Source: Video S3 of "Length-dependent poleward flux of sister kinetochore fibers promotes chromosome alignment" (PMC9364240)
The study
The authors combine a physical model with speckle microscopy in human cells to examine how microtubules move within the mitotic spindle and whether this relates to chromosome position. They deplete spindle proteins one at a time or in combination by siRNA and follow individual microtubules.

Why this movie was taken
It shows two of the depletions. Left panel: an RPE1 cell (non-cancer human epithelial line) treated with siRNA against CENP-E, a motor protein involved in kinetochore alignment. Right panel: an RPE1 cell treated with siRNA against Ndc80, the main coupler of kinetochores to microtubule ends. Red: CENP-A-GFP (kinetochores) and centrin1-GFP (centrioles, marking spindle poles), both in the same colour. Gray: SiR-tubulin at 1 nM, low enough to give separate speckles on microtubules. Live confocal imaging of one focal plane, every 5 or 10 s (which one is not stated for this movie). The printed clock, in the left panel, runs from 10 s to 230 s. Scale bar 2 µm.

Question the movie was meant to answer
How do tubulin speckles move relative to the poles and kinetochores in each of the two depletions?

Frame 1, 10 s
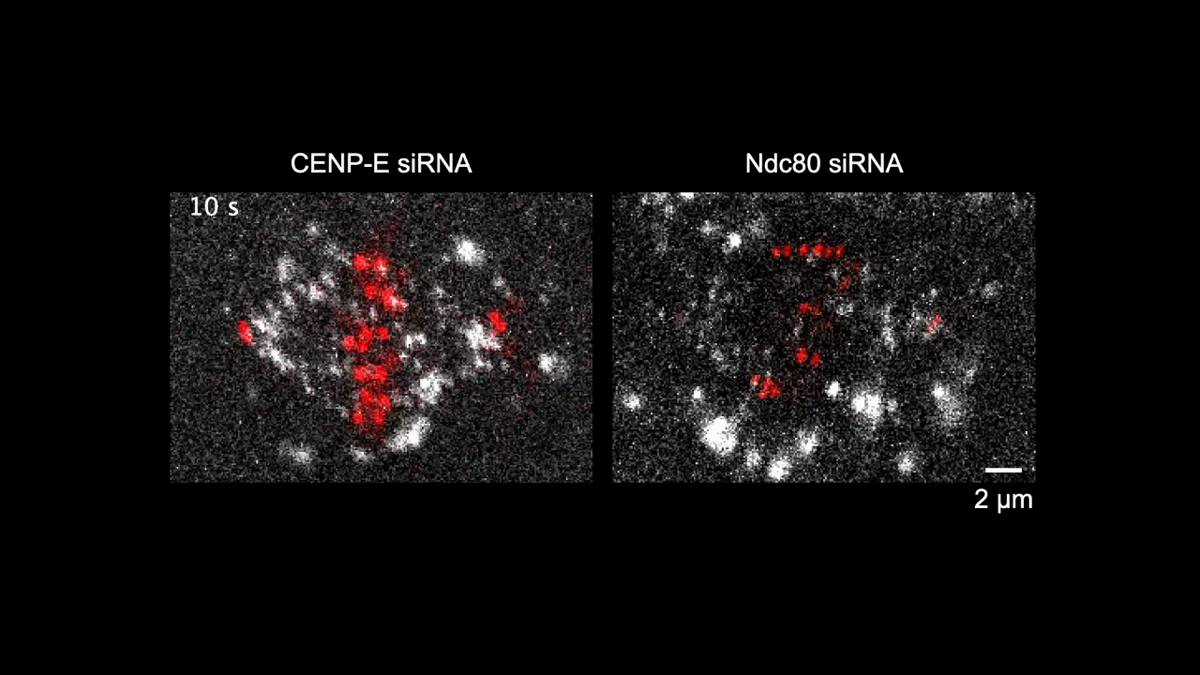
Both cells are in mitosis, and the CENP-E-depleted one clearly has a bipolar spindle, where antiparallel microtubules overlap at the midzone and are slid apart by motors such as kinesin-5. Kinetochore fibres run from the poles to the chromosomes, coupled end-on through Ndc80, and their tubulin drifts poleward (flux) as subunits are added at kinetochores and lost at poles. Bridging microtubules span the gap between sister fibres and, in other human cells, are tied to them and bear compression that balances the tension between sister kinetochores (PMC4728446). Sparse SiR-tubulin marks points on the lattice, so speckle motion reports microtubule movement. The depletions ask what happens when CENP-E, which helps bring chromosomes to the equator and is reported to promote flux in prometaphase (PMC8905165), or the end-on coupler itself is reduced.

In the CENP-E-depleted cell, most kinetochores in this plane lie in a plate, many as sister pairs, about midway between centrioles some 14 µm apart. Speckles line up in arms fanning from one pole, as expected for fibres. Faint CENP-A-GFP/centrin1-GFP signal near the other pole could be unaligned or out-of-focus kinetochores.

In the Ndc80-depleted cell, kinetochores are scattered in loose groups, including a row near the spindle's edge, consistent with weakened attachment. Only one centriole signal is clear. Speckles look less ordered, and the large bright tubulin-dye clumps are probably outside the spindle. Flux cannot be judged from one frame.

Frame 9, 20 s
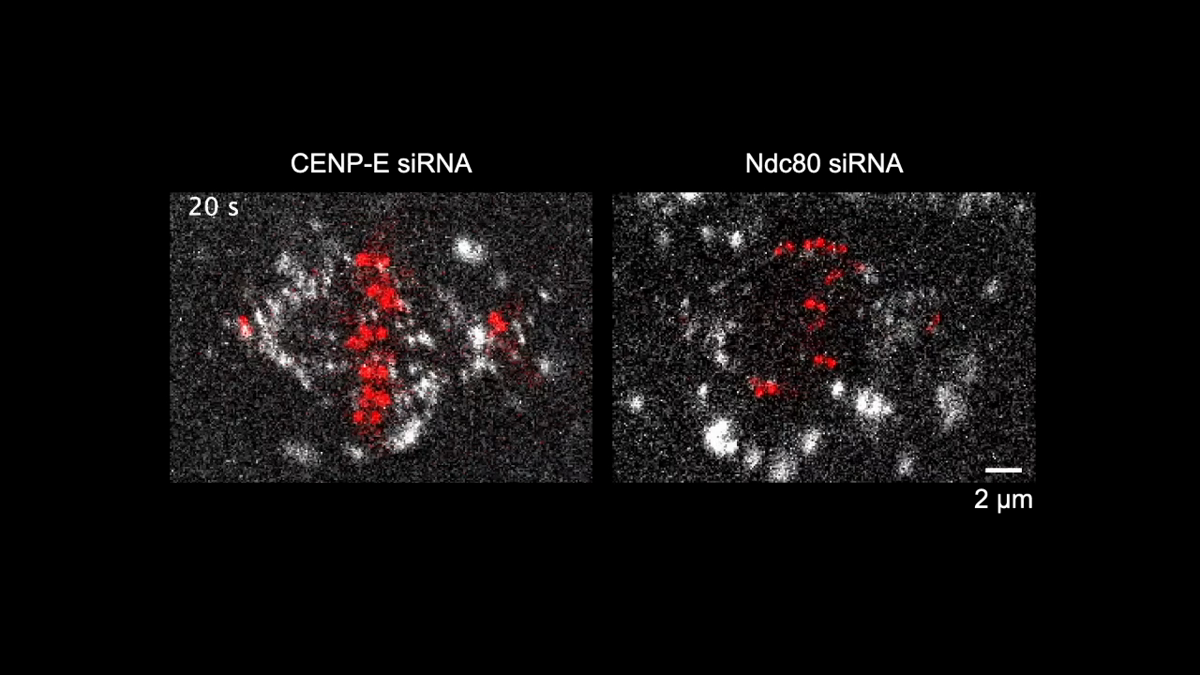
Sister kinetochores in the Ndc80-depleted cell are poorly held in place along the spindle. One pair below the middle moves nearly 1 µm toward the pole with the visible centriole, in two steps in the same direction, with both sisters travelling together. The row at the spindle edge bows outward by a few tenths of a micrometre, while the lower cluster rearranges or partly leaves focus. Residual end-on attachments, lateral contacts with motors, or pushing by microtubules could each drive such shifts.

Pairs here sit about 0.6–0.8 µm apart, against roughly 1 µm in the CENP-E-depleted plate. This fits lower tension across centromeres when the coupler is depleted, although tilted pairs would also look short.

In the CENP-E-depleted cell, the plate and one pole hold position while the pole where the arms meet shifts about 0.4 µm sideways, a small pivot. Speckles along the arms change their pattern. At the flux rates known from other human cells (about 1–2 µm/min), drift would be only 0.2–0.3 µm over 10 s, too little to assign direction yet.

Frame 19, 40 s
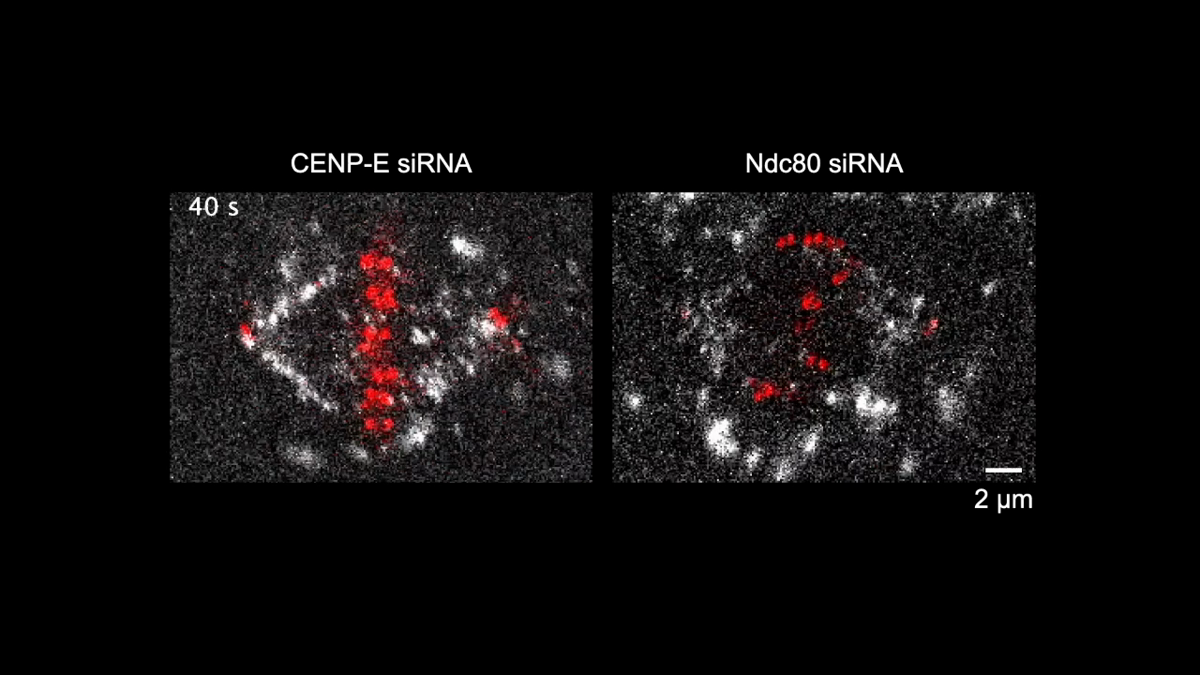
In the CENP-E-depleted cell, the plate follows its spindle as it tilts by about 3°, mostly in the last 10 s. Two of the three sister pairs in its lower half shift by about 0.6 µm toward the pole with faint extra GFP signal, the lowest one mainly late, while the pair between them hardly moves. Tilt explains only part of this, so each pair's own fibres probably contribute, and neighbours are not locked together. An off-plate kinetochore beside the middle pairs shifts the same way, closer to the plate. Two speckled arms now converge sharply on the opposite centriole, as kinetochore fibres should. A bright upper-arm speckle moves poleward in the image, but its distance from the pole hardly changes, so net flux remains uncertain.

In the Ndc80-depleted cell, the pair below the middle reverses by about 0.4 µm, so its earlier run was not sustained transport. The edge row barely moves. A faint second centriole signal, with speckles nearby, now suggests poles about 14 µm apart; the spindle probably remains bipolar despite weakened kinetochore attachment.

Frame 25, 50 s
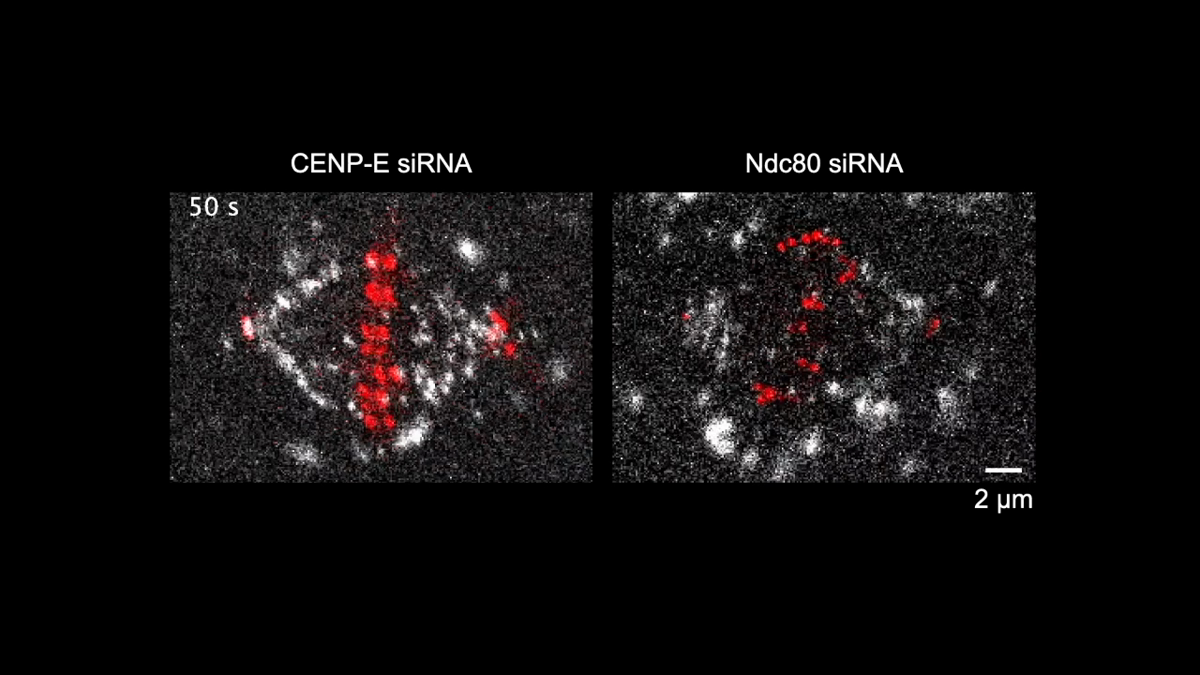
In the CENP-E-depleted cell, a sharp GFP spot appears about 1.7 µm from the centrioles of the pole opposite the arms, on the side away from the plate, almost as bright as they are. Both centrioles of that pole are already accounted for, so it is probably a kinetochore of an unaligned chromosome coming into focus, as expected when CENP-E is missing: blocking this motor traps some kinetochores near the poles (PMC8098747). The spindle itself turns slightly as a connected frame. The pole where the two arms meet moves about 0.3 µm sideways, and both arms move with it. The far end of the lower arm stays near the lower sister pairs, where a few speckles now almost bridge the gap, as expected for a fibre ending at a kinetochore. The bright upper-arm speckle, if it is the same one, remains a little over 4 µm from its centriole, so flux is still unresolved. A second middle pair now shows both sisters, and new speckles appear in the opposite half-spindle, probably because tilt brings other fibres into focus.

In the Ndc80-depleted cell, the pair below the middle continues its reversal by roughly 0.5 µm, toward the fainter pole. The edge row arches outward again. Such wandering fits weak anchoring along the spindle axis. Speckles collecting beside the fainter centriole strengthen the case for bipolarity.

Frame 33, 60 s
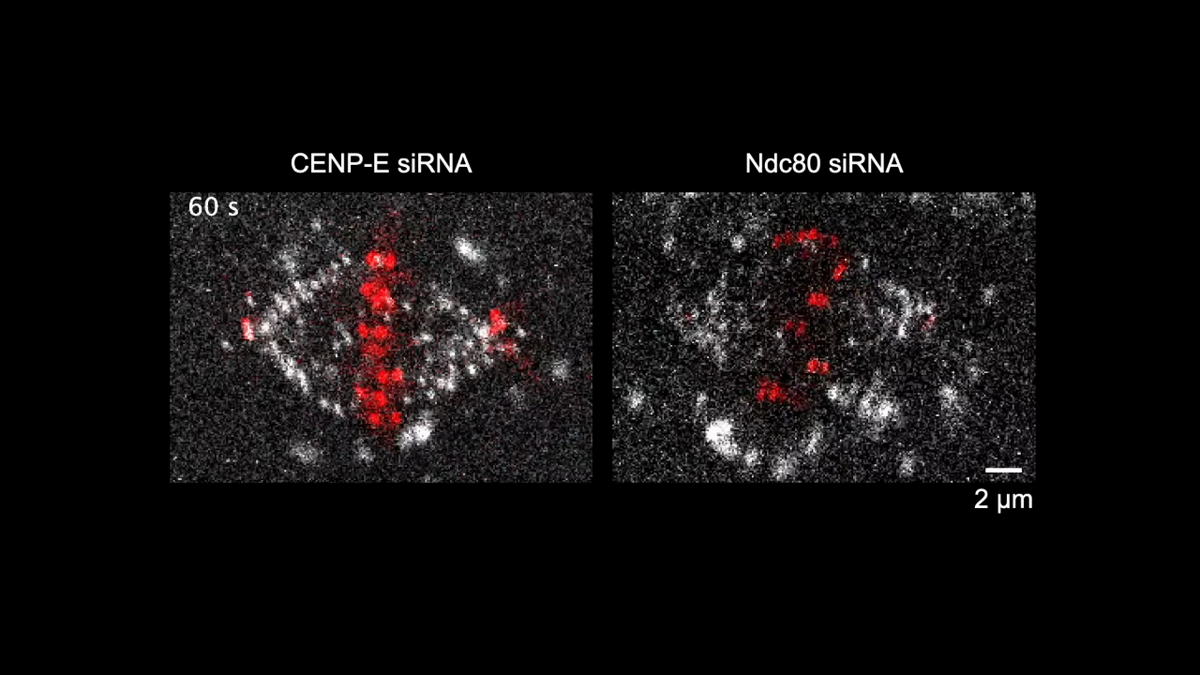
In the CENP-E-depleted cell, the spindle holds its shape while more of its fibre scaffold comes into the focal plane. The plate and both poles move by no more than a few tenths of a micrometre. The upper arm is now a straight row of separate speckles about 0.6–0.7 µm apart, reaching from near its centriole toward the outer sister pairs, as labelled points on one fibre or bundle should. Speckles in the other half-spindle also converge on their pole. This abrupt filling-in is probably a focus change, so individual speckles cannot be matched and flux stays unmeasured.

In the Ndc80-depleted cell, the wandering pair below the middle reverses again, moving about 0.6 µm toward the brighter-centriole pole, mostly late in the interval; its sisters stay about 0.65 µm apart. The middle pair shifts the same way by about 0.4 µm, but the edge row barely moves, so the whole spindle is not simply drifting. Speckles remain concentrated near both poles and sparse beside the kinetochores, consistent with few stable kinetochore fibres, though sparse labelling could contribute.

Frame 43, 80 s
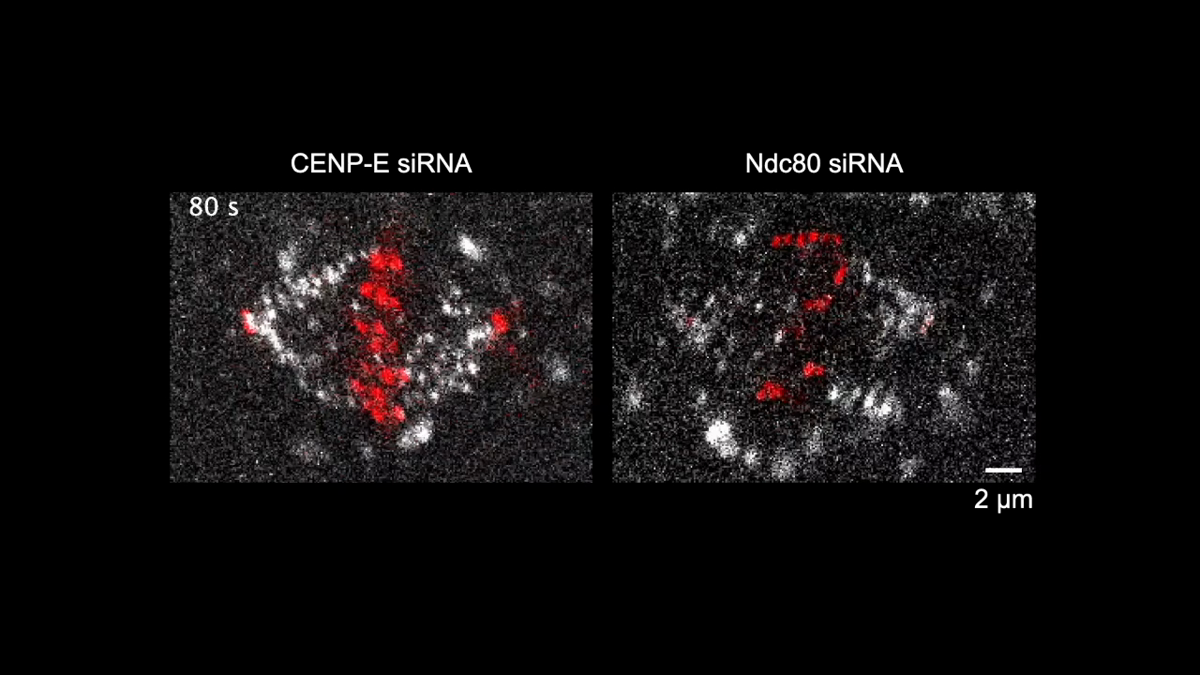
In the CENP-E-depleted cell, the pole where the two arms meet moves about 0.3 µm sideways and the lower arm swings inward with it, while the opposite pole barely moves. The spindle therefore pivots slightly, and sister pairs keep their roughly 1 µm spacing as the plate becomes more slanted. Speckles along the upper arm now almost reach the outer sister pair, as expected for a kinetochore fibre, although tilt could have exposed this end. The brightest stretch of the lower arm lies closer to its pole, but a shift of well over 1 µm in 20 s is too fast for normal flux. Changing focus probably contributes. Expected drift also approaches the speckle spacing, so neighbours are easily confused.

In the Ndc80-depleted cell, the wandering pair drifts back about 0.3 µm toward the fainter pole, a smaller reversal that again argues against sustained transport. The edge row flattens without moving along the spindle, and the middle pair turns oblique, consistent with weak end-on anchoring. Fewer speckles remain near the fainter pole, perhaps through defocus.

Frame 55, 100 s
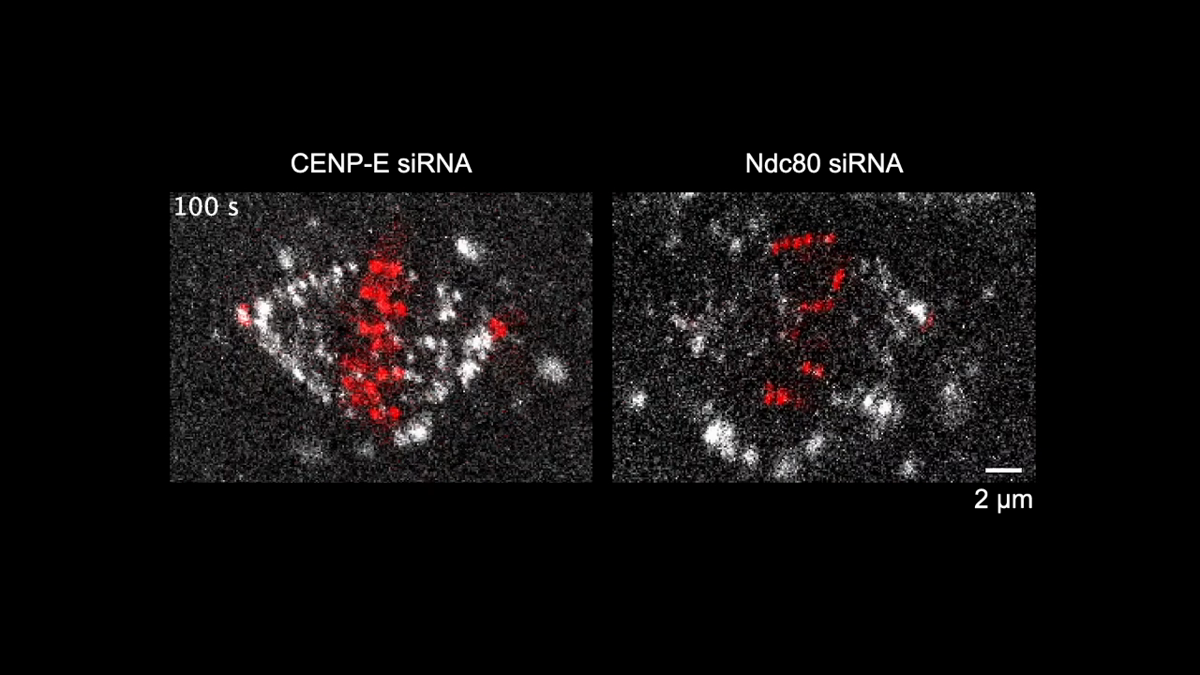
In the CENP-E-depleted cell, the spindle turns by about 3° with little change in length. Its poles move roughly 0.4 µm in opposite sideways directions while staying about 14 µm apart, and the lower sister pairs shift with the turn. Fibres therefore still couple plate and poles, while pulling on astral microtubules, known from other cells, could supply the torque. The lower plate also widens: kinetochores on its arm side move about 0.5 µm toward the arm-bearing pole and others appear beside them, partly rotation and probably partly new pairs entering focus. The lower arm is now nearly continuous from pole to lower pairs, as expected for kinetochore fibres, while the upper arm's plateward end fades. Speckles in the opposite half look more clustered toward their pole, which would fit poleward flux, but refocusing could produce the same pattern.

In the Ndc80-depleted cell, the wandering pair now barely moves along the spindle, only tilting, and the edge row slants. Speckles near the brighter-centriole pole now form a line converging on it, so microtubules still focus there. This line passes alongside the nearest kinetochores rather than clearly ending at one, so it is possibly a non-kinetochore bundle.

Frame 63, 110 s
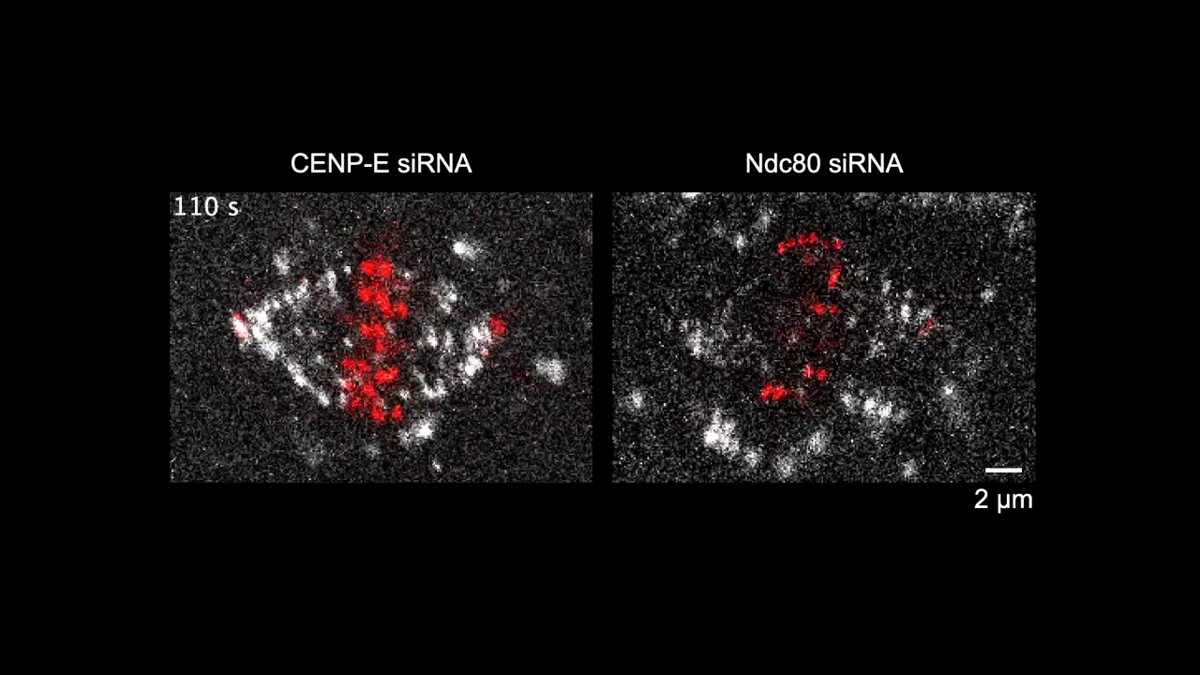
In the CENP-E-depleted cell, the spindle again pivots as one mechanical unit. The pole where the arms meet swings about 0.6 µm sideways and about 0.3 µm outward while the other stays nearly still, so the spindle lengthens slightly, or lies flatter in the focal plane. The outermost sister pair on the upper-arm side shifts about 0.4 µm toward the swinging pole, and the lowest pair shifts slightly the other way, as rotation predicts. Upper-arm speckles beside the plate move the same way by about 0.3 µm, but their distance from the centriole hardly changes, so this is not measurable flux. The lower arm sharpens into a straight fibre whose plateward end stops short of the nearest kinetochores, probably where labelling or focus fails.

In the Ndc80-depleted cell, the edge row arches again and shifts a few tenths of a micrometre toward the brighter-centriole pole, while the wandering pair barely moves. The speckle line at that pole persists at first, then breaks up late. The centriole stays clearly visible, so the cell keeps its pole, and either microtubule turnover or a slight focus change could have dispersed the line.

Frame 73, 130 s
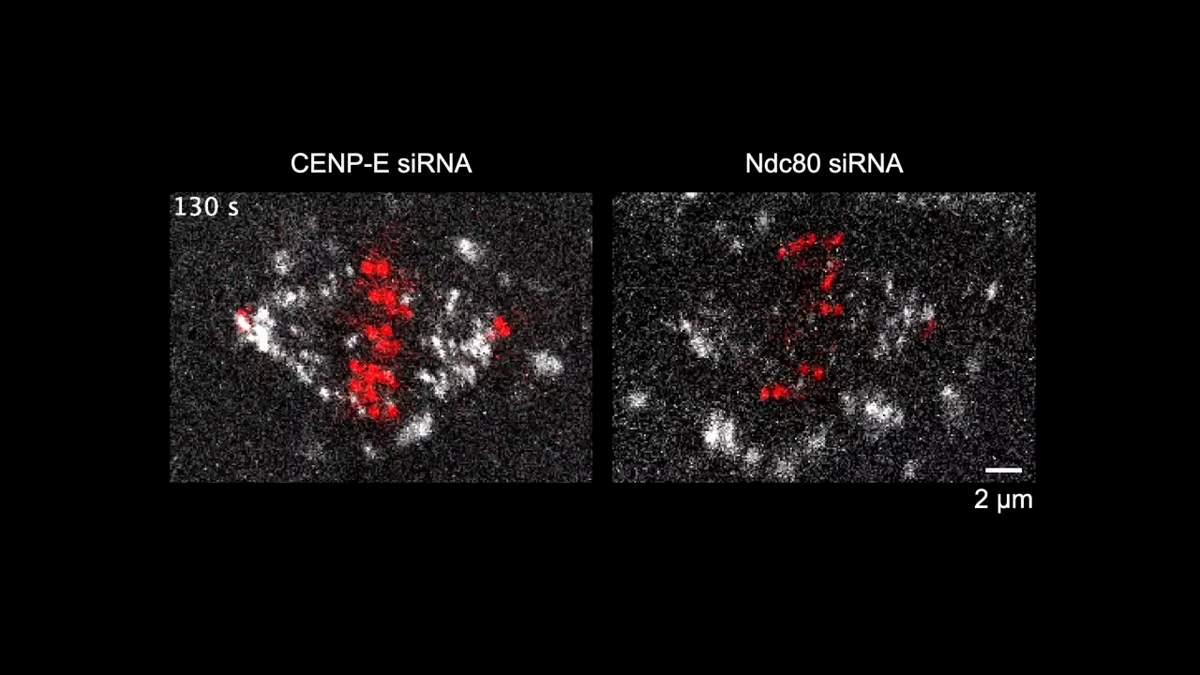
In the CENP-E-depleted cell, the lower plate draws together along the spindle axis. The lowest sister pair shifts about 0.3 µm toward the pole where the arms meet, mainly in the last 10 s, while kinetochores on the plate's arm side retreat from that pole by about 0.3 µm toward the equator; the top pair hardly moves. Because these neighbours move in opposite directions, unequal pulls by their own fibres fit better than a shift of the whole plate, though tilt may add to it. Two speckles in a second strand inside the lower arm also seem to move roughly 0.3 µm poleward in 10 s. The kinetochores nearest that arm do not follow, so this could be flux, but the pair of speckles is hard to identify between frames. Both arms fragment while the pole brightens, probably through refocusing.

In the Ndc80-depleted cell, kinetochores move independently: the middle pair shifts about 0.3 µm toward the brighter-centriole pole, the wandering pair slightly the other way, and the edge row splits. This supports weak common anchoring.

